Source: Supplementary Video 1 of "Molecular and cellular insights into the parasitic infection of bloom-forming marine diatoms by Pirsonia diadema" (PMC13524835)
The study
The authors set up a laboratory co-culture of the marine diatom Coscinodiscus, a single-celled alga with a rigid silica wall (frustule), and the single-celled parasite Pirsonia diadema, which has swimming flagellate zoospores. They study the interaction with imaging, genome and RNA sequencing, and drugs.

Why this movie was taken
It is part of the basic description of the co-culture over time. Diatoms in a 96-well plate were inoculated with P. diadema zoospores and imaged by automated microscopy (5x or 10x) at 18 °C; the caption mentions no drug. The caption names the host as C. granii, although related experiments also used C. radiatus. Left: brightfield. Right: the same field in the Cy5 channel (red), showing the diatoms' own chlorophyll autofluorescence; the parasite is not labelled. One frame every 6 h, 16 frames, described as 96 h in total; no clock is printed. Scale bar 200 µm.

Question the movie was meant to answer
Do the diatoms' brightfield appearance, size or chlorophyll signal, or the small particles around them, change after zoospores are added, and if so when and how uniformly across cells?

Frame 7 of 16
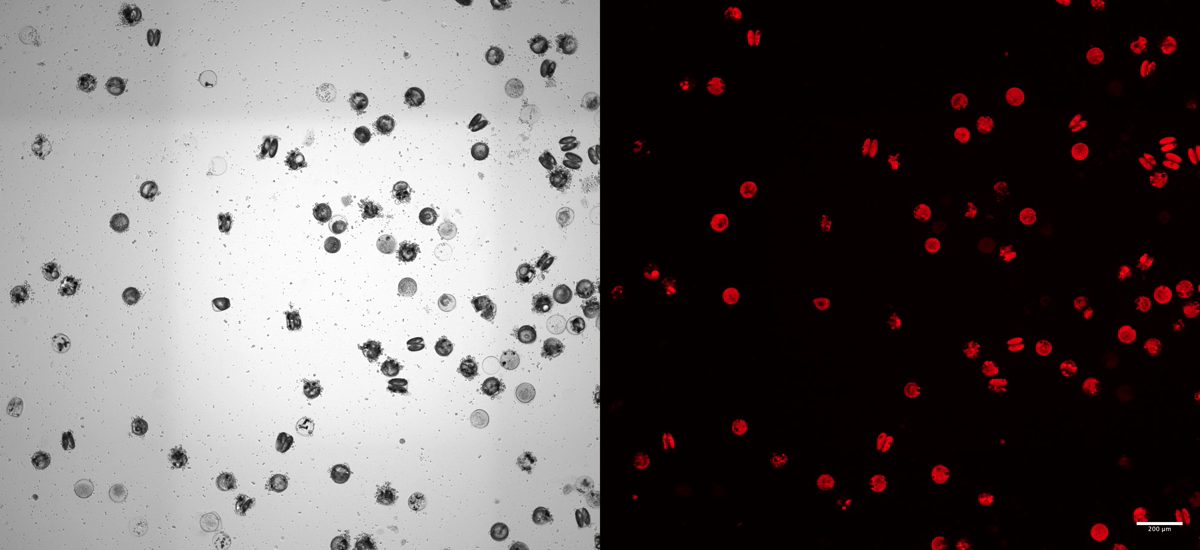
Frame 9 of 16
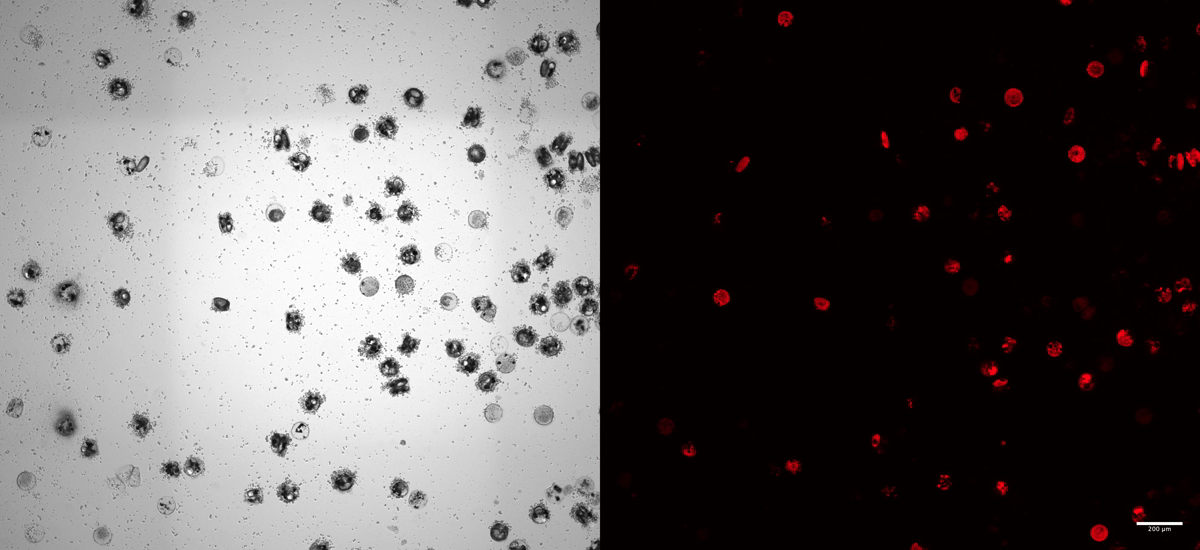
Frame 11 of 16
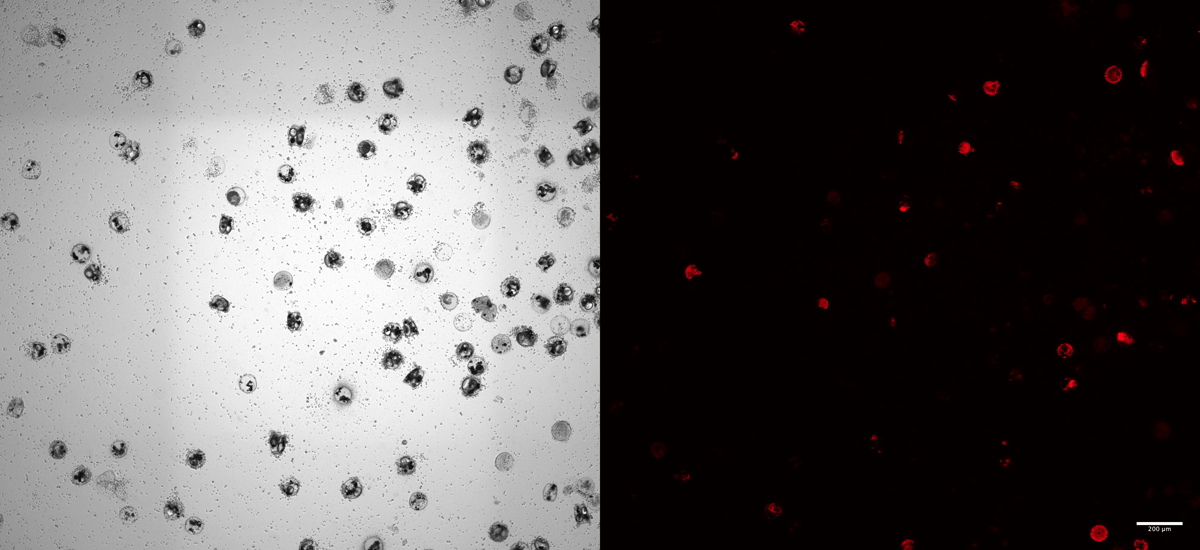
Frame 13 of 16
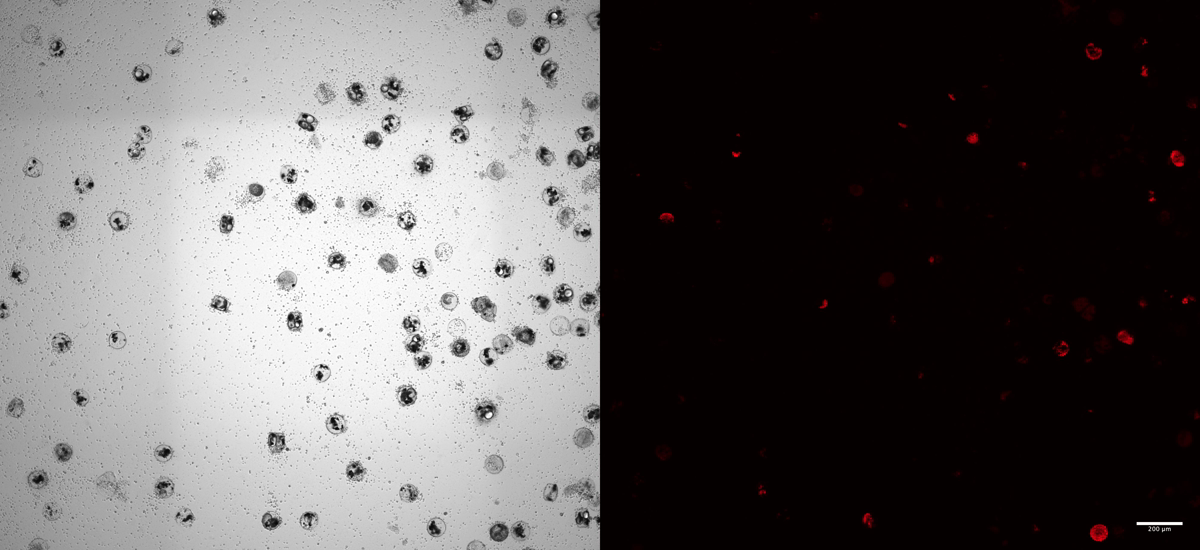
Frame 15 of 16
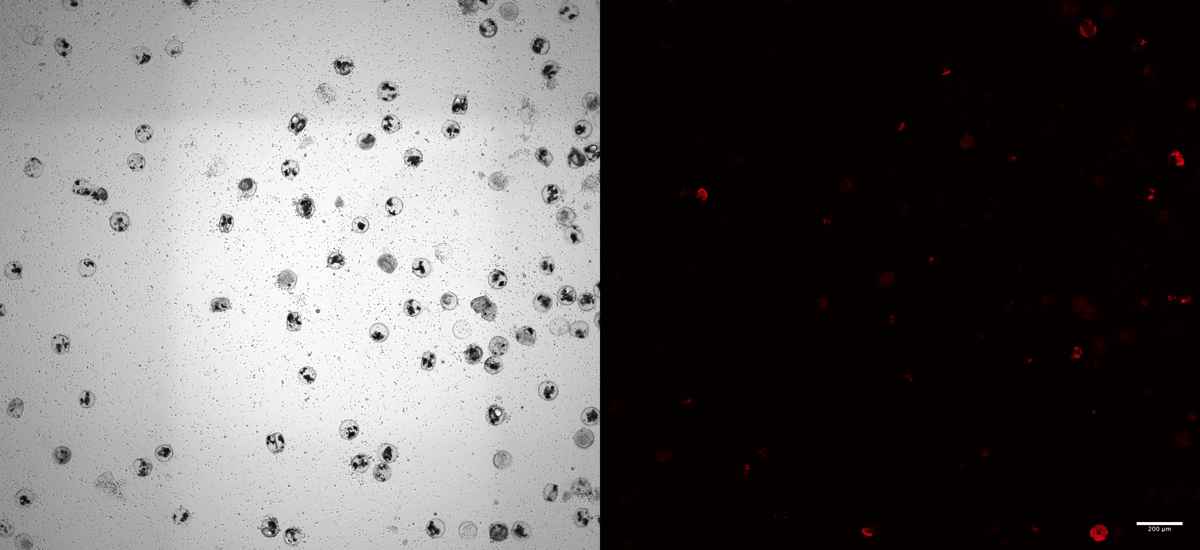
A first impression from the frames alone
A diffuse halo marks hosts just before they become bare, residue-filled frustules. Seen: in scattered frames an individual host is surrounded by a smooth grey halo while nearby hosts look sharp. By the next frame or two the same host is usually a clear frustule with dark residue and few attached bodies; the haloed host of frame 13 is bare in frame 14. Inference: the halo may be a dense swarm of flagellates blurred by swimming during exposure, that is, near-synchronous release. If so, auxosomes on one host would mature or receive a shared cue together, and the halo would give a label-free marker of release. Local defocus, a host lifted by flagellar beating, or spilled soluble contents could also make it.

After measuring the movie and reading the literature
Grey haloes on diatoms: real, but not release-specific
Nine infected or dying diatoms were each caught in a brief grey cloud; five had already lost most of their parasites and chlorophyll, but two were collapsing cells with few or no parasites, so the cloud is not a specific sign of parasite release and what it is made of was not tested.

The decisive tests (motion at video rate, refocusing, a DNA dye) cannot be run on 6-h still frames, so what fills the haloes is untested. The one test of my own reading that could be run was negative: haloes are not significantly tied to chlorophyll collapse (2 of 67 collapse steps, 4 of 510 others, p=0.15).

The haloes themselves are real. Nine hosts carry a smooth grey cloud while neighbours and free zoospores stay sharp, and it usually lasts one frame. Four of seven measurable ones reach the 99th percentile of controls; two do not reach the 95th.

The claimed order, halo then bare host, is only partly right. Five of nine were already clear or nearly clear and dark in red when the halo was seen. One ended as a mottled disc and one kept its chlorophyll and did not become bare. Two that the first reader did not list are collapsing hosts: in frame 2 an unfringed host with a shrunken protoplast spills fluorescent debris; in frame 14 a one-sided plume leaves a host with few attached bodies. In both, chlorophyll more than halves in the next step. At least one fringed host became bare with no halo seen. A halo is therefore neither specific to parasite release nor seen at every release.

For the five newly clear hosts, a swarm of released flagellates remains possible. Parasite-sized specks are raised in two of them (ratios 1.68 and 1.43), but not in two others (0.97 and 0.44), against a control range of 0.68-1.66. One halo shows dots finer than nearby zoospores. Defocus is a partial rival: several rims are soft, and blurred normal hosts darken their surroundings by up to 0.013, enough for the weaker haloes but not for the two in frame 9 (0.030-0.031) or the frame 14 plume. Whether auxosomes leave one host together is unknown, because my index of auxosome loss failed its check.

The best guess, at 45%, is a mixed set of clouds of debris or microbes around dead or leaking hosts. Bacteria swarming around a lysing diatom have been filmed elsewhere (PMC13710752), and infected diatoms attract bacteria (PMC9944279). No bacterium is seen here.

The source paper reports auxosome detachment after host death but, in the text read, no halo. Its Fig. 1f could not be opened, and reporting-summary pages 1 and 3 add nothing. The release-marker idea is not supported; the halo is a small, real, unexplained feature.

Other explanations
1. Flagellate swarm or near-synchronous release (first reader), about 30%, for the 5 infected, newly clear hosts only. For: 5 of 9 have shed most auxosomes; the paper says auxosomes detach after host death and become motile; specks are raised in 2 of these (1.68, 1.43) and 1.25 in f13. Against: 4 of 9 haloes are not on such hosts; specks are 0.97 and 0.44 in the other two; free zoospores in the same frames are sharp. A dense out-of-focus swarm is not excluded. Synchrony within a host is untested: my auxosome-loss index failed its check.

2. Local defocus or a lifted host, about 20% as main cause in some hosts. For: rim sharpness is at the 2nd percentile in f9 (65,423) and f13, 11th-15th in three others; f10 (499,531) dims in red and recovers. Against: blurring three normal fringed hosts to similar rim loss (0.106-0.127) gave far-ring darkening of 0.002-0.013, against 0.030-0.031 in the two f9 haloes; but 0.013 overlaps f13 (0.010) and nearly f11 (0.017), so defocus is not excluded for those. The f14 plume is one-sided.

3. Soluble spill alone, about 3%: too short-lived (inference).

4. Stitching or illumination, about 2%: haloes follow hosts, not seams.

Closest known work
- Nearest: PMC13710752 (opened). Alteromonas macleodii swarming around a lysing Thalassiosira rotula cell (Fig. 4d, Supplementary Video 3), with motility over 1.8 s. Same: a cloud around one lysing diatom. Differs: added known bacterium, proven motility, no eukaryotic parasite. Left as new here: only that brief clouds occur around 9 Coscinodiscus in a Pirsonia culture; contents unknown.
- PMC10653928 (opened): Alteromonas swims toward Thalassiosira pseudonana, likened to the response to lysing diatoms. No parasite.
- PMC9944279 (opened): bacterial colonisation 3.5-fold higher on chytrid-infected diatoms, possibly by chemotaxis. Attached bacteria, no transient halo.
- PMC8201943 (not opened; search abstract): chytrid infection of Asterionella and bacteria.
- PMC13524835 (source, opened): auxosome detachment, no halo.

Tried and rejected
- Association of haloes with chlorophyll collapse: not significant (2/67 vs 4/510 steps, p=0.15; automatic score 3/67 vs 18/510, p=0.45). The test has little power, since 6 of the 9 haloed hosts contribute no step (already dark or not linked by the tracker). I dropped the earlier claim that chlorophyll generally collapses around the halo.
- Automatic fringe index to time auxosome loss: found only 3-4 releases where many more hosts go bare by eye; fails its positive control, not used.
- First ring measure picked up illumination edges, replaced.
- f14 (580,507) dropped (edge, scale bar); f2 and f14 (365,137) too crowded for the speck and rim test.
- A dwell-time figure is no longer claimed: it assumed every host passes through a halo, which is untested.

